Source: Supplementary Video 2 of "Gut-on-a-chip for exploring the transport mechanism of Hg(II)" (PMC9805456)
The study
The authors build a PDMS microfluidic chip in which human intestinal epithelial cells (Caco-2 line) grow on a porous membrane (20 µm thick, 5 µm pores) between two microchannels. The chip applies fluid flow and cyclic stretching, and carries sensors for barrier resistance and mercury ions. They use it to study mercury uptake and damage.

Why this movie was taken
It accompanies the description of dynamic culture, which the paper compares with static Transwell culture. Printed text gives the conditions: 1% tensile strain at 0.15 Hz, medium flow 160 µL/h, shear stress 0.02 dyne/cm². The movie opens with a title card. The microscope view is a single greyscale panel with no fluorescent marker evident; the imaging mode is not stated for this file, nor are culture day, frame interval, playback speed or scale. Arrows and text are overlaid on the image and are not part of the sample. No mercury treatment is mentioned for this movie.

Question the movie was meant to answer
What does the Caco-2 cell layer look like in the chip under flow and cyclic strain, and does it move or change during the recording?

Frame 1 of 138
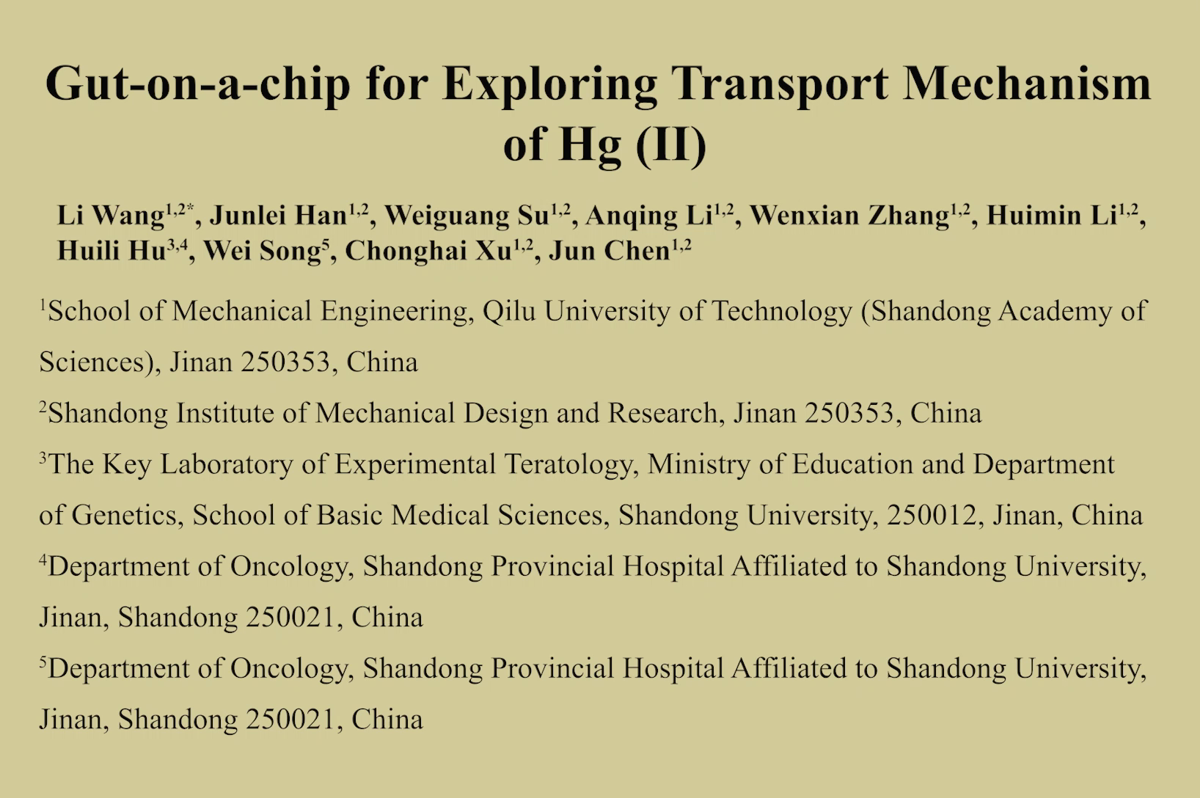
Caco-2 cells come from a human colon tumour, yet once confluent they stop dividing and differentiate into a polarised layer resembling the absorptive lining of the small intestine. In other cultures, tight junctions seal neighbouring cells near their apical side, adherens junctions and actin couple them mechanically, and microvilli with transporters develop on the apical surface. Solutes, including mercury ions, must then pass through the cells or between them, so junction integrity and membrane transport together set what crosses.

In this chip the layer sits on a porous membrane between two channels. Flow renews medium and shears the cells very gently, while stretching imitates gut motility: at 0.15 Hz each cycle lasts about 6.7 seconds, and 1% strain would lengthen a 20 µm cell by only about 0.2 µm. The cells should feel this through their membrane adhesions and junctions; elsewhere, such cues speed Caco-2 polarisation and can promote villus-like folding. The movie asks whether the layer stays continuous and attached, and whether it moves passively with its support or changes itself.

No cells are visible yet, only the title card, so confluence, differentiation and barrier state remain unknown. Without mercury mentioned, I would treat what follows as a baseline culture.

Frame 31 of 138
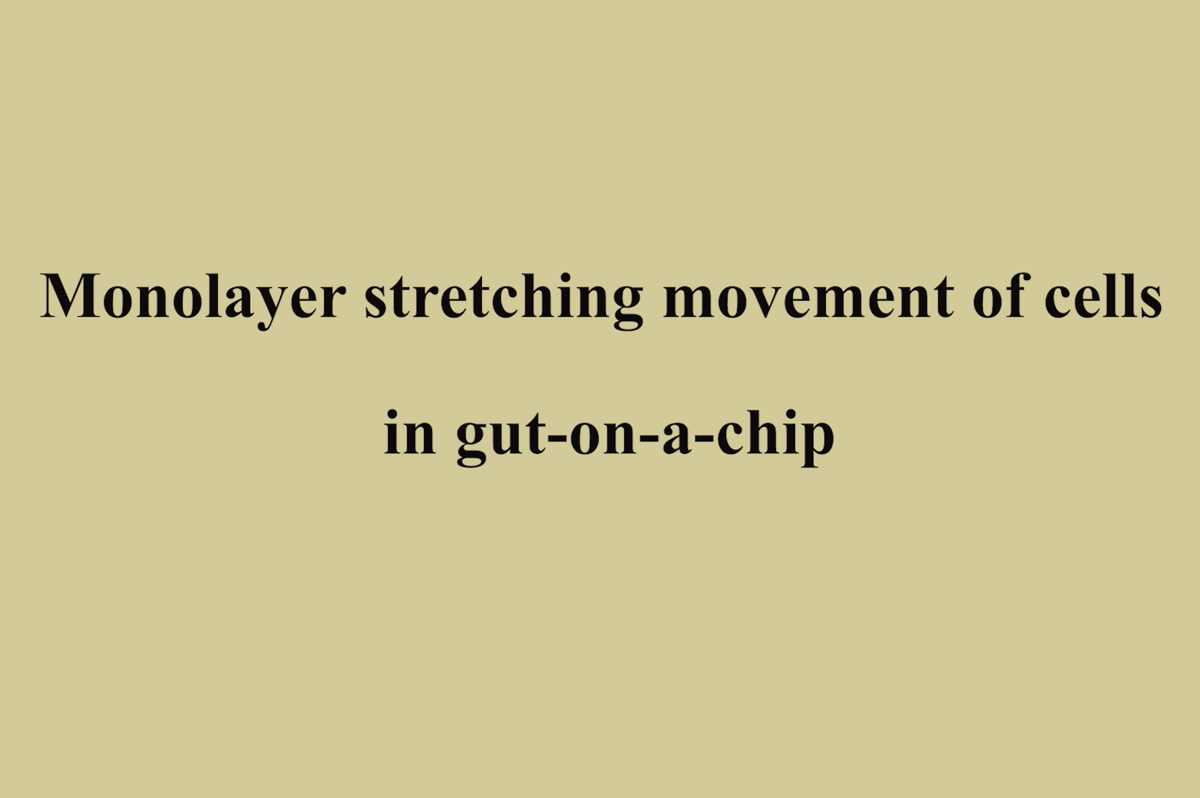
The Caco-2 layer is still not in view; a second title card names what follows as "monolayer stretching movement of cells", so the authors are presenting a single-cell-thick sheet that moves because it is stretched. That is their description, and confluence and attachment still have to be judged from the cells themselves.

The wording sets up a testable distinction. If the membrane carries the cells, neighbours should shift together and return with each cycle, keeping their contacts, because integrin adhesions tie them to the support and cadherin junctions tie them to one another. Cells crawling on their own would instead drift slowly, exchange neighbours and not return in step. A shift shared equally by every cell would show only that the support moved; strain requires the spacing between cells to change, and at 1% that change may be hard to see.

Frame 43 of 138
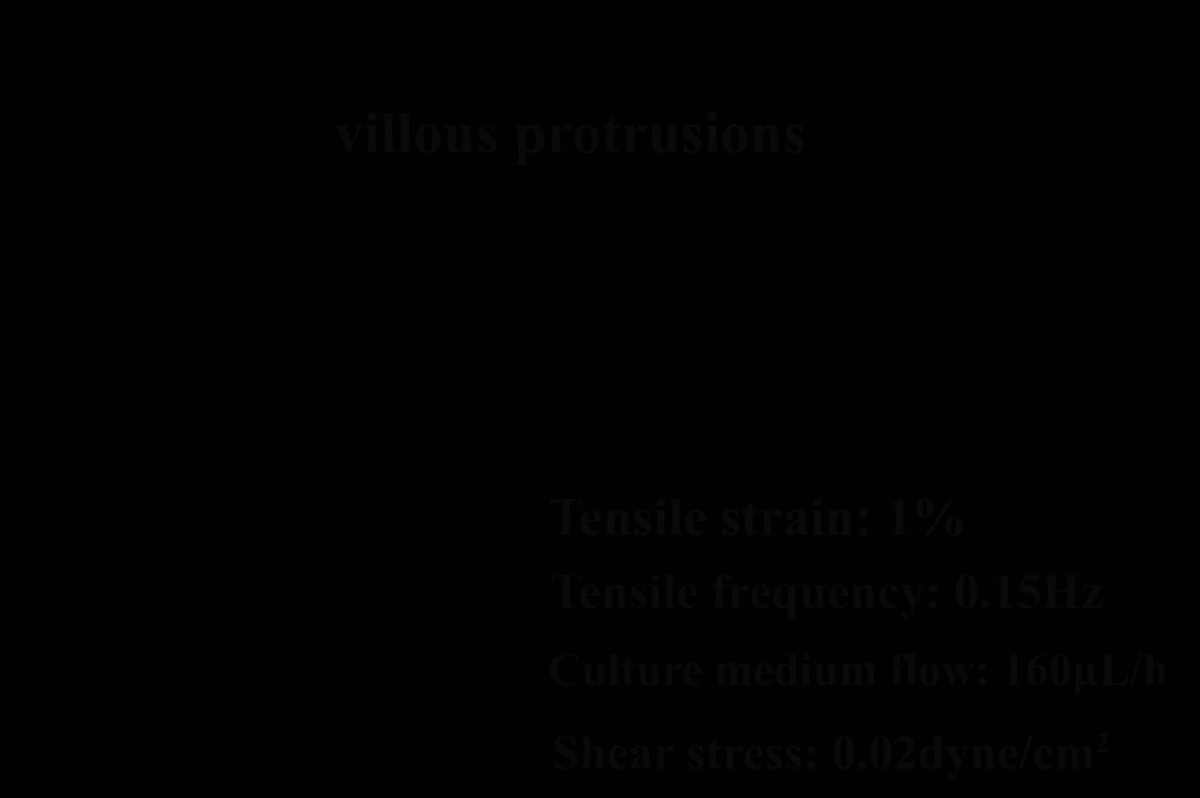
The Caco-2 cells are still hidden while the picture fades in, but a label now names "villous protrusions", so the authors see the layer as raised into folds rather than flat. These would be multicellular folds, far larger than the microvilli on each cell's apical surface, and a sheet can fold this way while remaining one cell thick.

In other Caco-2 chips, a similar shear with about 10% strain at 0.15 Hz produced villus-like folds within days. Later work credited flow in particular, which washes away a Wnt inhibitor (DKK-1) that the cells secrete basally. At the 1% strain printed here, flow may therefore matter more than stretch, though this movie cannot separate them. Piled-up cells, or domes lifted by fluid pumped beneath a sealed layer, could look similar from above, so the label remains the authors' interpretation until the cells appear.

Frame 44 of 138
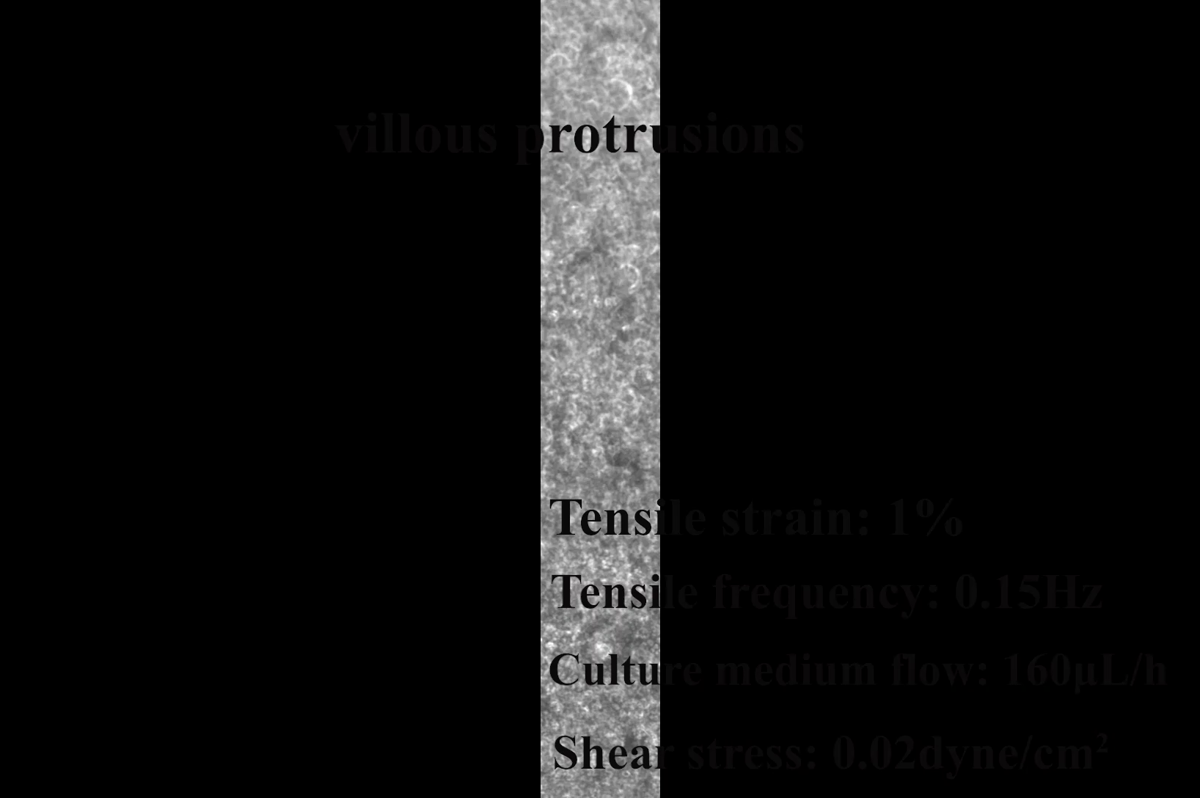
The Caco-2 cells appear to form a crowded, continuous layer: the first strip to come into view is filled with closely packed, cell-like texture and shows no obvious bare membrane. The strip's straight edges come from a video transition, so they are not channel walls and its opening is not growth or stretch.

Brightness here probably reflects how cell edges, curved surfaces and thickness bend or block light. The few curved bright rims, wider than the surrounding grain, could be the margins of raised folds, but rounded cells, small domes or bubbles would also give arcs. The darker patches may be thicker or out-of-focus tissue, and the 5 µm membrane pores could add to the fine grain. This supports confluence in the visible strip, but does not show sealed tight junctions, which need a resistance or tracer measurement. With only one view of the cells, their movement cannot yet be judged.

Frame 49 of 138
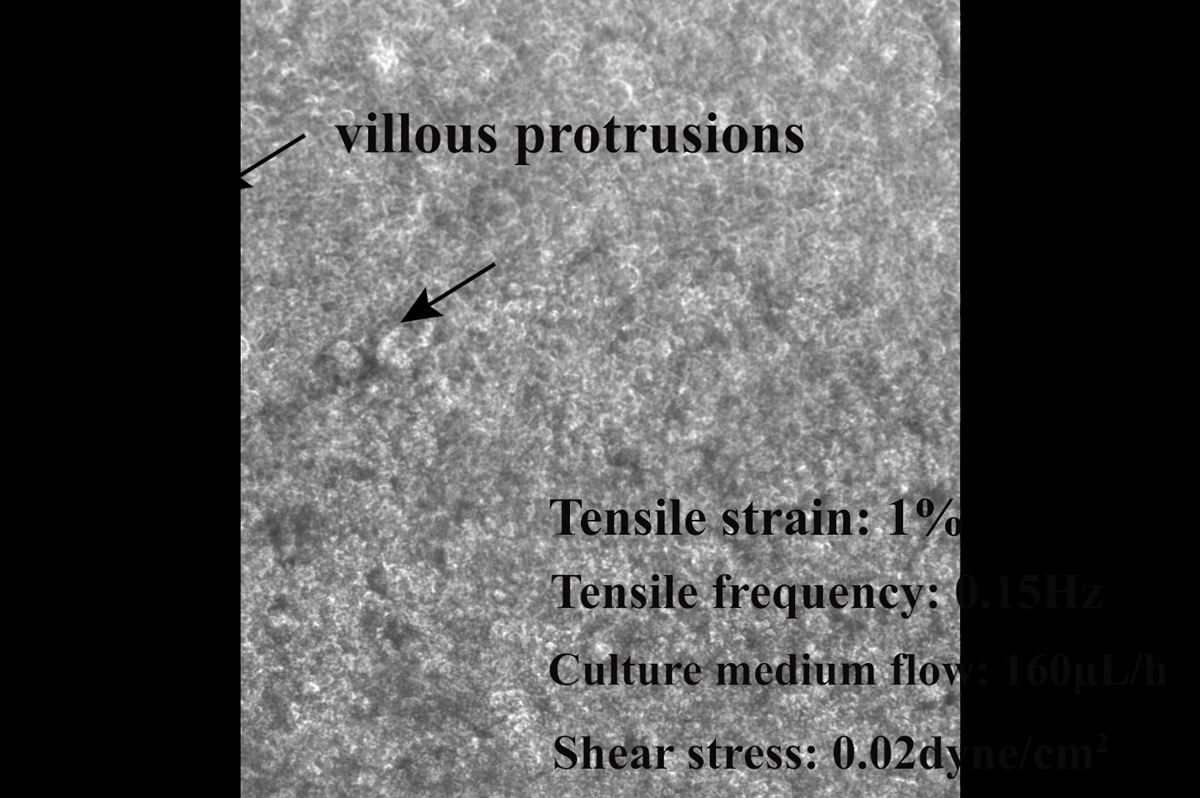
The Caco-2 layer remains crowded and continuous across the much wider area now uncovered, with no clear gap down to bare membrane, which extends the case for confluence beyond the first strip. An arrow marks one of the authors' villous protrusions: a rounded, bright-rimmed body beside a similar one, with a dark patch between and below them. Each is several times wider than the surrounding grain, so each is probably a raised group of cells whose curved sides bend light, with the dark patch a cleft or out-of-focus slope. Small fluid-filled domes or piled-up cells remain possible, because a view from above gives no height. Most of the layer lacks such bodies, so any folding of this kind looks local here.

The curved rims and dark patches visible from the start keep their positions and spacing. The cells therefore show no detectable stretch or crawling yet, though the interval may cover only a small part of one strain cycle.

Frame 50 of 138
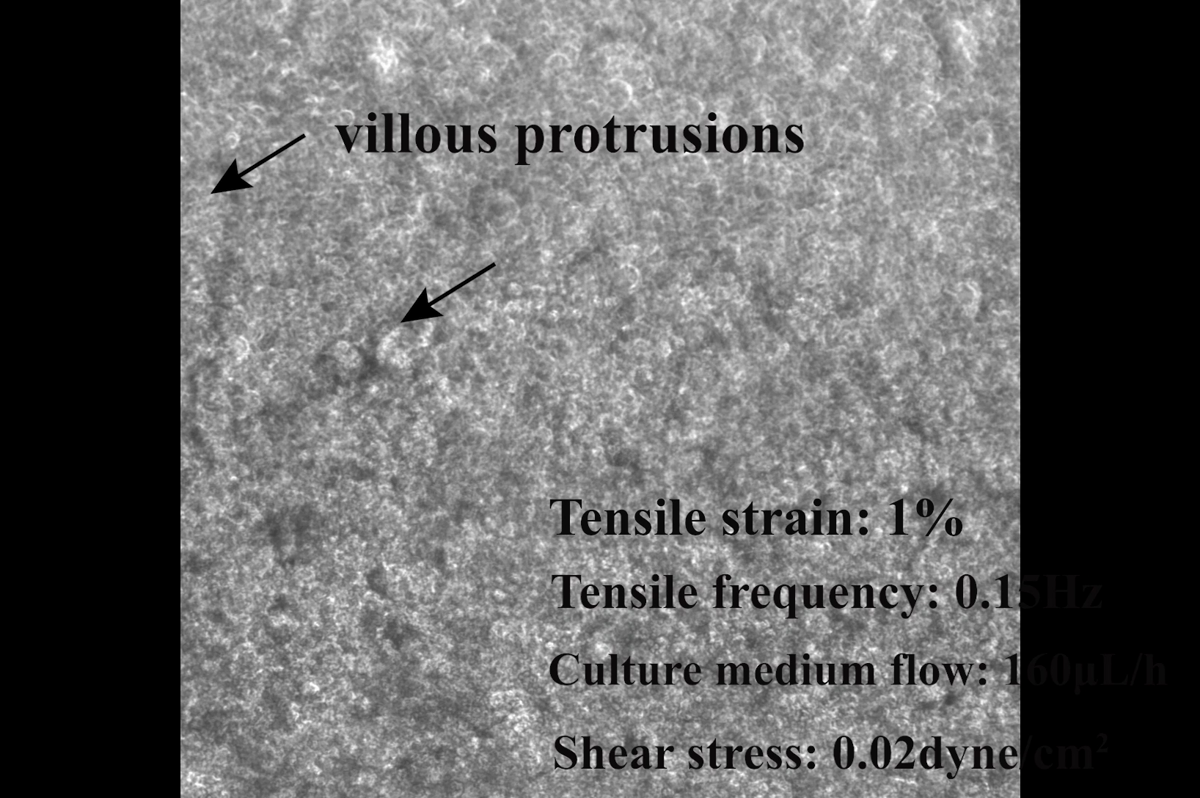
The Caco-2 layer did not visibly change over this interval. The transition uncovered more of it on both sides, and the new margins are as closely packed as the rest, with no bare membrane.

The authors' second arrow can now be followed to its tip, but the cells there show only diffuse shading, without the clear bright-rimmed body seen at the first. That protrusion may be lower, out of focus or still partly hidden, so its identification is weaker. Conversely, a few unmarked rounded, partly rimmed bodies have appeared on the opposite side. My earlier impression that relief was confined to one place therefore looks too narrow: small raised groups, domes or rounded cells may be scattered through the sheet.

The bodies visible in both frames keep their positions and spacing, so the cells show neither shared displacement nor measurable strain. With an unknown interval, this cannot tell us whether stretching is paused or simply too small to see.

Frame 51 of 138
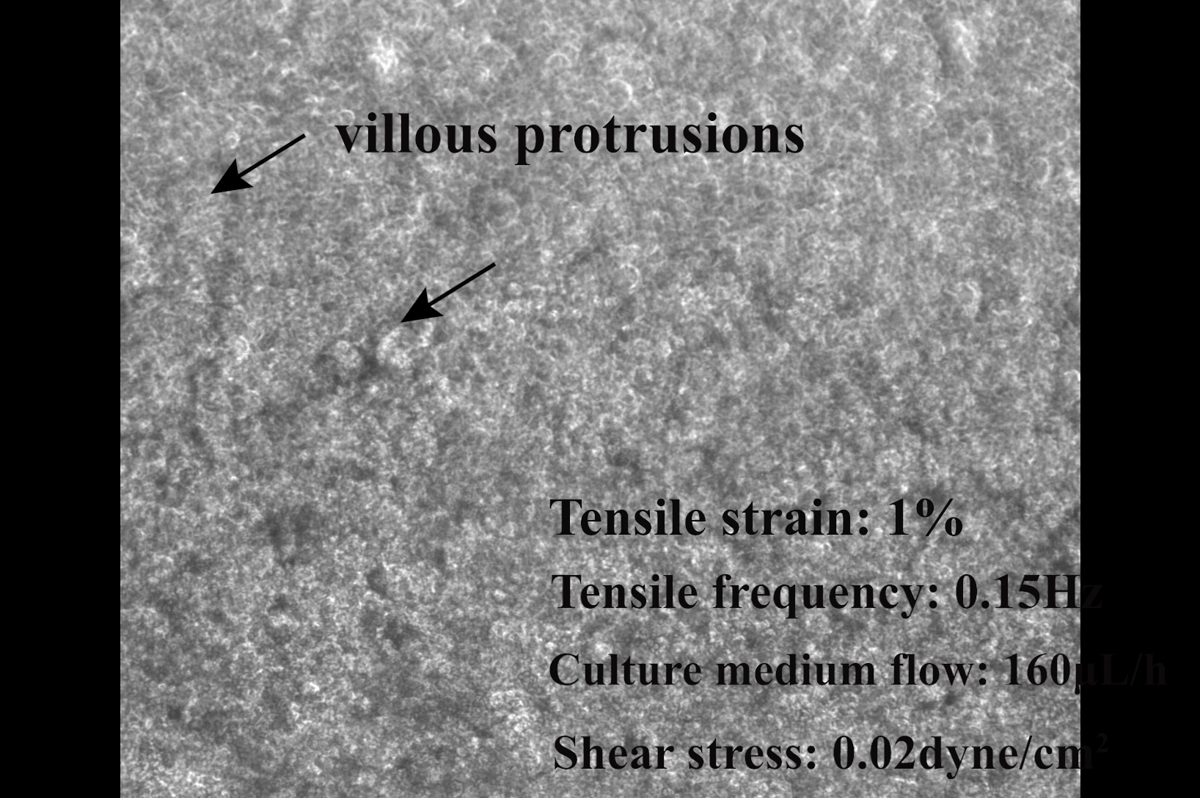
The Caco-2 layer holds still over this interval while the transition uncovers more of it. The new margins are as crowded as the rest, with no bare membrane, and one adds a few small, partly rimmed bodies, so slight relief seems scattered through the sheet.

The cells around the second arrow's tip are now fully uncovered, so concealment no longer explains why no rimmed body appears there. Faint dark streaks run through the layer below the tip. They could be a shallow groove beside a low fold, but uneven thickness or focus would look similar.

The rimmed bodies on opposite sides of the layer keep their spacing. I earlier called 1% strain possibly too small to see, but that holds mainly between neighbours: in an attached sheet, extension adds up with distance along the stretch axis, so a full stroke should separate far-apart bodies detectably. The interval is therefore probably a small fraction of a cycle, or stretching is paused or the image held during the transition.

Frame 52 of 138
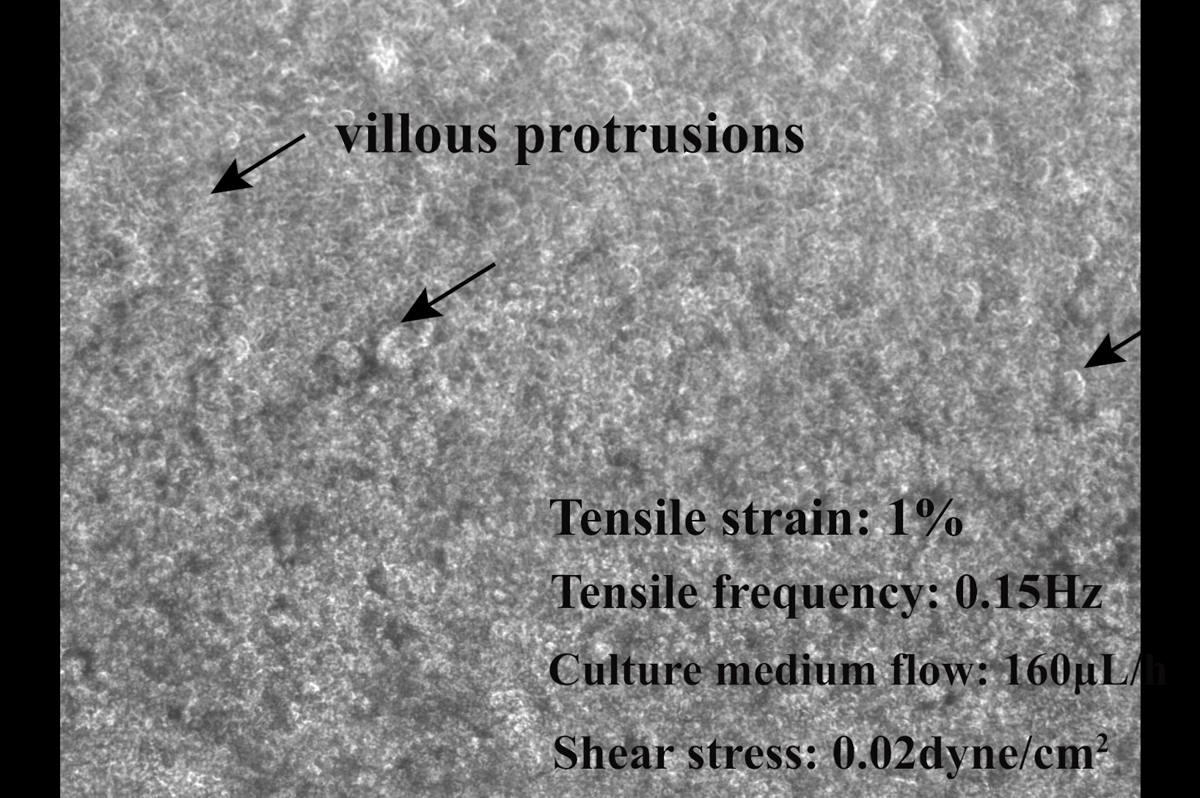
The Caco-2 layer did not visibly change over this interval. The newly uncovered margins are again densely packed with no bare membrane, and bodies already in view keep their positions and spacing, so there is still no sign of strain or crawling.

What is new is that a third arrow marks a second clear rimmed body, far across the layer from the first. The authors' villous protrusions are therefore separate and scattered, which supports the earlier impression of widespread slight relief. This body looks smaller than the first and has a bright arc mainly along one side. It could be a low fold of a few cells, but a single rounded cell or small dome would also fit, since no scale or height is available. Several unmarked neighbours share the same one-sided arc, so the lopsided look probably comes partly from the lighting and should not be read as folds leaning under flow or stretch.

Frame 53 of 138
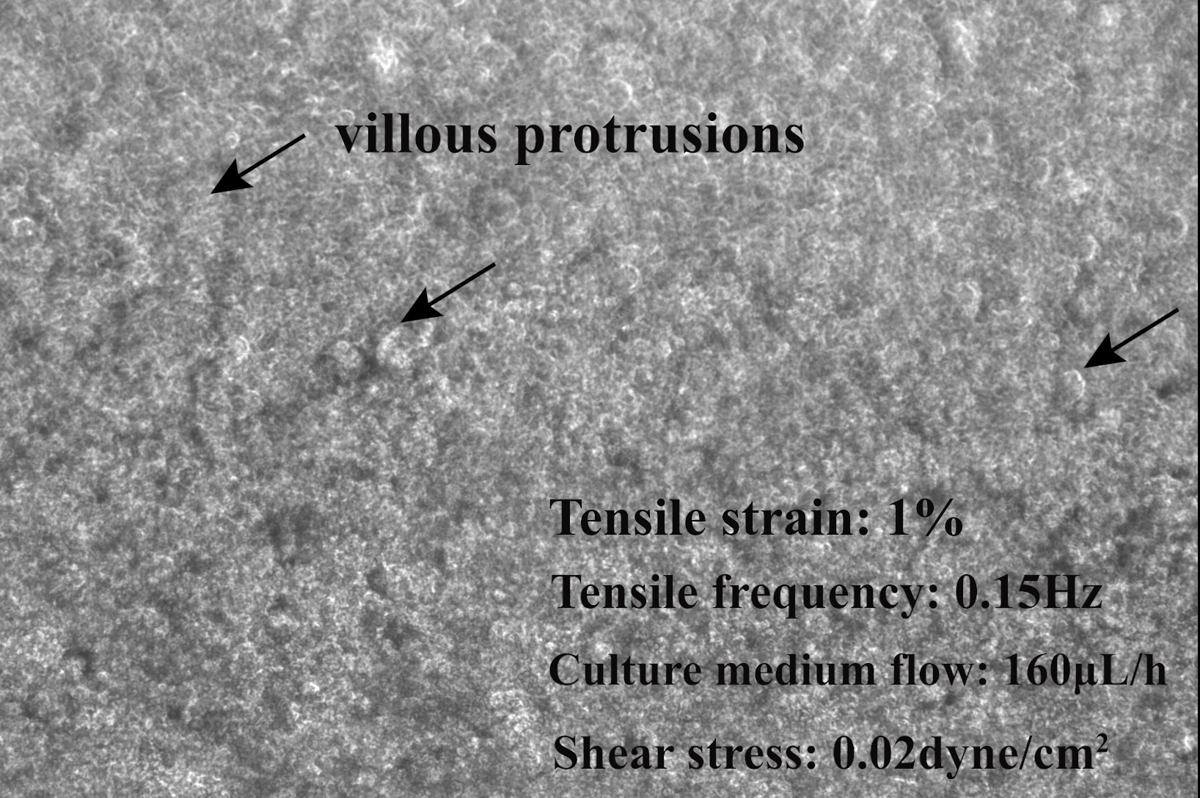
The Caco-2 layer did not visibly change, but nearly all of it is now uncovered and it is closely packed throughout, with no gap down to bare membrane. This completes the case for confluence in this view, though not for a sealed barrier. The last margins add a few more small, partly rimmed bodies, so low folds, small domes or rounded cells are probably scattered across the sheet.

The marked bodies stay at their arrow tips and keep their spacing. A full 1% stretch along the line joining the two clear ones would change their separation by roughly a quarter of the smaller body's width, which should be detectable; stretch across that line would show less. No channel wall is visible to reveal either the stretch or flow axis. With the transition almost over, continued stillness from here would point to a pause or a slow stroke, not just an image held during the reveal.

